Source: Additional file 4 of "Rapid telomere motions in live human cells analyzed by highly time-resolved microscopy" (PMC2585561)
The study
The authors label telomeres in live human cancer cells, film whole nuclei in 3-D at high time resolution with the OMX microscope, track individual telomeres, and test how their motion relates to telomere length, capping and energy supply.

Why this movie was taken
It is part of the basic description of telomeres in UMUC3 bladder carcinoma cells; the caption names no treatment. It is a brightness-enhanced view of one nucleus taken from a movie of three nuclei. The greyscale spots are telomeres labelled with a GFP-tagged telomere-binding protein (TRF1 or TRF2; the caption does not say which). Spot intensity is used in the study as a relative measure of telomere length. In the study, a stack of 17 focal planes 0.5 µm apart, covering the whole nucleus, was taken every 1 s for 200 s; this file has 120 frames, so its exact time span is unsure. The frames are probably projections of the stacks. The whole nucleus can drift during imaging. There is no printed clock or scale bar.

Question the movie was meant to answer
How do individual telomeres within a single live nucleus behave over a short time, and how do they compare with one another?

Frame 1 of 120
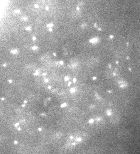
This UMUC3 nucleus carries its chromosome ends as telomeres, TTAGGG repeats coated by shelterin, the protein complex that keeps DNA ends from being treated as breaks. TRF1 and TRF2 bind the double-stranded repeats directly, so a longer tract holds more GFP-tagged protein, and spot intensity gives a relative length. Each telomere is tethered to its chromosome. In other interphase nuclei, chromatin jostles constantly but stays locally confined, and the movie can test how far each end wanders and whether neighbours differ.

The nucleus appears to be in interphase, since some fifty telomeric foci lie scattered through it rather than gathered on a metaphase plate. They range from barely visible to very bright, consistent with unequal tract lengths, although the enhanced contrast clips the brightest and depth also affects intensity. Several telomeres sit in close pairs or small groups, such as the cluster near the centre. The large, elongated foci could be long telomeres or several ends together; in a projection, ends at different depths can also overlap. Foci probably undercount chromosome ends, because very short telomeres may be undetectable. The haze between foci is probably unbound GFP-TRF protein plus out-of-focus light. One frame cannot show motion, so whether grouped telomeres are physically associated remains open.

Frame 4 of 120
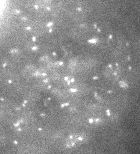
The telomeres are already jostling individually while keeping their neighbourhoods, as expected for chromosome ends tethered to chromatin that is shaken by thermal and possibly ATP-dependent forces. Over these few seconds nearly every focus stays near its starting place. Small shifts in different directions, such as one member of the central trio closing in on its partner while other foci move the opposite way, cannot be explained by whole-nucleus drift alone.

Two apparently single foci now look double. The elongated one below the central cluster separates into two linked spots only in the current frame, while the compact one nearer the lower nuclear edge resolves into a doublet over successive frames. This favours more than one telomere in each, rather than one long tract. They could be unrelated ends, or sister telomeres if the cell has replicated its DNA. Their joint persistence so far does not prove attachment.

One bright telomere at the opposite side fades progressively, probably through movement in depth or blurring; repeat loss is implausible this quickly.

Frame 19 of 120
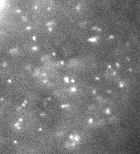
The telomeres keep exploring small territories, but they now differ clearly in mobility. Several isolated foci hardly move, by a tenth of a spot width or less, while one small isolated telomere beside the central group shifts outward by about two-thirds of a spot width and the large bright focus by nearly half of one, so being isolated or bright does not fix an end in place. Members of close groups rearrange around each other: in the central trio all three line up in a row, then the middle telomere stays against one partner while the third pulls clear. In the cluster at the lower nuclear edge, two foci draw markedly closer. Constrained diffusion of each chromosome end could produce all of this; in a projection, neither approach proves contact or fusion.

The two doublets noted earlier persist in different ways. The elongated pair swings to a new angle but stays joined throughout, which strengthens the case for two ends moving together. The other pair pivots, separates most clearly midway, then closes into one focus at the end; whether its ends overlap in depth or have come together cannot be told.

The partner of a bright telomere nearby dims, partly returns and dims again, as expected for movement through focal planes. Brightness over seconds is therefore a poor guide to tract length.

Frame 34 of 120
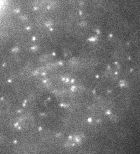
The telomeres continue confined jostling, and the central group shows how separate chromosome ends can pass for one bright, long tract. Its brightest member opens into two distinct foci, closes into one blob, then reopens. These are most simply the two members of the trio that had come together earlier and now part again, so neighbours that merge optically are not necessarily fused. The lowest telomere of the group also stretches, turns and briefly looks double, so it may hide a second end. Unrelated neighbours, loosely associated ends or replicated sisters all remain possible.

Mobility still differs: several isolated telomeres hardly move, while one near the upper edge shifts inward by about one and a half times its own width, mostly early, and then slows. Since the stationary foci rule out whole-nucleus drift, its local chromatin probably moved or relaxed; one step does not establish motor-driven transport. Near the large bright telomere, an elongated neighbour turns, compacts and ends up alongside it, though they may still lie at different depths.

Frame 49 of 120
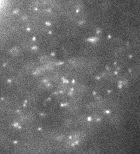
The chromosome ends still wander within small territories, but close neighbours follow independent paths, so proximity alone does not mean linkage. In the central group, the lowest telomere is compact at first, then opens about midway into two dimmer signals that remain distinguishable. This strengthens the earlier suspicion of a second end and brings the group to at least five signals. Beside it, the pair that opened before closes, forms a bent blob and only partly reopens.

Toward the upper part of the nucleus, one telomere stays close to its partner at first, then moves away late and mostly in one step of about a spot width. The mobile telomere near the upper edge turns back, moving outward again by about its own width, which fits a tethered end wandering in a larger territory better than one-way transport. In the lower-edge cluster a bright member settles late beside another and the third stays put. By contrast, the elongated pair below the centre swings but remains joined, making shared or tethered chromatin more likely there, though still unproven.

The large bright telomere and several compact isolated ones scarcely move. Mobility therefore probably reflects local chromatin constraint, and brightness alone does not predict it.

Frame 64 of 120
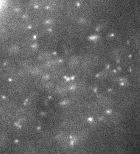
The nucleus makes one abrupt jolt that carries nearly all its telomeres with it. Between frames 51 and 52, about nine foci in ten shift toward the upper edge at once, by roughly 0.4 of a spot width, although the nucleus as a whole had kept almost still until then. Telomeres low in the nucleus follow too, slightly less far and more sideways, and the upper ones creep a little further afterwards, so slight deformation or rotation probably accompanies the shift. In the wider recording of this field, neighbouring nuclei move much less at that moment, so this nucleus or its cell moved rather than the stage; what drove it is not shown.

One telomere near the upper edge moves in that direction about three times as far as its neighbours, in steps, reversing its earlier inward excursion. Confined diffusion with a loose tether could explain this; directed transport is not shown.

In the central group, the bright pair closes, reopens and ends in a V, with one member nearly bridging to the neighbouring telomere, an arrangement not yet proven to be contact. The two signals of the lowest telomere collapse into one blur and the elongated pair dims in the same frame as the jolt. A shift or tilt in depth probably explains both, so their joint dimming says little about linkage.

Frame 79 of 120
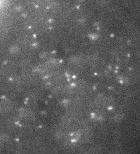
Chromosome ends that looked like single, stable foci keep proving to be composite and mobile. The bright compact telomere in the lower nucleus opens in the second half of the interval into two signals and stays uneven and double, so some of its brightness probably comes from a second end rather than one long tract; unrelated neighbours or replicated sisters both fit. It also moves by more than its own width beyond the motion it shares with the rest of the nucleus.

After resting since the jolt, the nucleus begins to drift slowly the same way, from about frame 70. Several lower telomeres move by unequal amounts, while most upper ones shift less and one near the upper edge moves against them. Nuclear deformation or rotation, plus local chromatin motion, probably explains this better than drift alone.

In the central group, the near-bridge does not last: the pair reopens, closes and stretches, while the third telomere ends clearly separate, arguing against stable linkage. To its side, two telomeres draw together and pivot around each other, and a nearby dim focus sharpens and brightens, probably by moving into focus rather than gaining repeats.

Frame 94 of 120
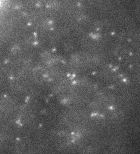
Two telomere ends turn together as a close pair, the clearest sign here that one bright focus can hold more than one chromosome end. The composite telomere in the lower nucleus briefly compacts, reopens, then pivots through roughly a right angle while its two signals stay close. They finish in a row with a dim neighbour that has sharpened. Replicated sisters or shared local chromatin probably explain the coordinated motion, but attachment remains unproven.

Most telomeres also drift slightly in a common direction. One in the upper nucleus goes about twice as far that way, while a nearby pair moves against it, so local chromatin motion adds to nuclear drift.

In the central group, the pair stretches toward the lowest telomere, then leaves one compact spot and a faint bridge, so the second end has probably shifted in depth. Several other telomeres dim, including a formerly sharp isolated one; focal movement or bleaching is likelier than repeat loss.

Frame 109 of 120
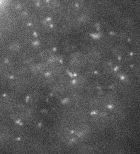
The chromosome ends keep moving within confined neighbourhoods, and one mobile member accounts for most of the rearrangement in the central group. Its two compact companions largely hold their positions, while the third focus stretches into a bar reaching toward the lowest telomere and then, at about frame 98, divides. A compact inner signal swings up against the upper companion while a dim outer one stays behind, and a few frames later the two are bridged again as a bar. The focus therefore holds at least two ends, loosely held if at all, and switching neighbours within seconds argues against a stable bond with either companion.

In the lower nucleus, the composite telomere closes and reopens twice yet its two signals stay together, whereas the dim neighbour repeatedly blurs and sharpens. Linkage therefore looks more plausible for the pair than for the whole row.

Two telomeres in the upper nucleus shift outward together by about a spot's width while foci just beside them barely move. These are the pair that had moved against the drift before, so they largely regain their earlier places relative to the nucleus. A shared patch of chromatin could do this, though coincidence remains possible. A dim telomere beyond the central group sharpens and then fades, most simply by crossing the focal planes.

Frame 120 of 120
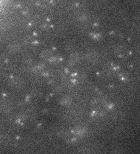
The telomeres end the movie still moving within small neighbourhoods, and in the central group two ends part again. The stretched focus first compacts, then divides: one signal settles against the upper companion, forming a close doublet, while the other stays behind as a separate, dimmer spot. This second separation confirms two ends and makes tight linkage between them unlikely. The lowest telomere again broadens into two signals.

By contrast, the composite telomere in the lower nucleus pivots by about half a right angle or more without its signals parting. Having stayed together through repeated turns, they are probably sisters or ends on shared chromatin, though neither is proven. The elongated pair below the centre, a single blur ever since the nucleus jolted, dims further, probably from defocus and bleaching, so its linkage cannot be followed.

A small isolated telomere beside the central group shifts away by about two-thirds of a spot width while many ends across the nucleus barely move, so local chromatin, not drift alone, sets mobility. Overall, ends differ in mobility and companionship, and brightness reports repeat length only once overlap and depth are excluded.

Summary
Telomeres are tied to their chromosomes, so each GFP-TRF focus moves only as far as its local chromatin allows. From frame 1, some fifty foci lie scattered as in interphase, and most stay in small territories to frame 120 (about two minutes if each frame is one 1-s stack, which is unsure). With shared motion removed, the typical displacement nearly stops growing after about 16 frames, at roughly 0.4 of a spot width, as confinement predicts; over that delay single telomeres range from about 0.1 to nearly one spot width. The nucleus holds still until a single jolt between frames 51 and 52 and drifts slowly from about frame 70, adding up to about one and two-thirds spot widths by the end. The lowest central telomere and the lower composite focus move about one and a half times as far. Several bright foci are or become composite: the lowest central telomere from about frame 40, the lower composite focus by frame 79, and another central focus whose two signals part at frames 98–102 and again by 120. The lower doublet turns repeatedly without parting. Foci and haze both dim, so bleaching and depth changes, rather than repeat loss, probably explain most fading.

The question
The movie answers this partly. It shows clearly that telomeres in one nucleus undergo confined motion, that their mobility differs, and that close neighbours usually move independently. The telomere near the upper edge is the most mobile, moving in by frame 34, out by 64 and in again by 79; the small isolated one beside the central group shifts about a spot width sideways, returns and shifts out again (frames 1, 19, 94, 120), while several isolated foci follow little but the shared drift. Central rearrangements appear in frames 19, 64, 94 and 120. Brightness also differs widely from frame 1 and shows no clear relation to mobility in this nucleus, but it cannot be read simply as length: contrast clips, depth varies, and even the large bright focus looks lumpy in frames 94 and 120. Diffusion type, true contact and any length–mobility relation need 3-D tracks from more nuclei, corrected for drift.

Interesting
1. The lower composite focus keeps its two signals together through several turns (frames 79–120). They could be ends on shared chromatin or replicated sisters, which in human cells stay joined until cohesion is resolved in G2 (PMC7335080). Confidence is moderate for coordinated motion, low for its cause. A PCNA cell-cycle marker and chromosome-specific subtelomeric labels, tracked in 3-D, would test this.

2. Central telomeres come together and part within seconds to tens of seconds. Encounters may be brief and weak, without stable bonds; I am fairly sure the arrangement changes, but unsure that any true contact occurs. Two-colour tagging of particular ends, with 3-D separation times compared against randomly chosen neighbours, would tell association from chance overlap.

3. The whole nucleus shifts within one frame interval (51–52), while neighbouring nuclei in the wider recording move much less. A sudden cytoskeletal pull or release on this nucleus is one guess, with low confidence; I am confident of the jolt itself, though a short gap in recording is not excluded. Imaging the nuclear envelope and actin or microtubules alongside telomeres, with and without inhibitors of each, would test it.

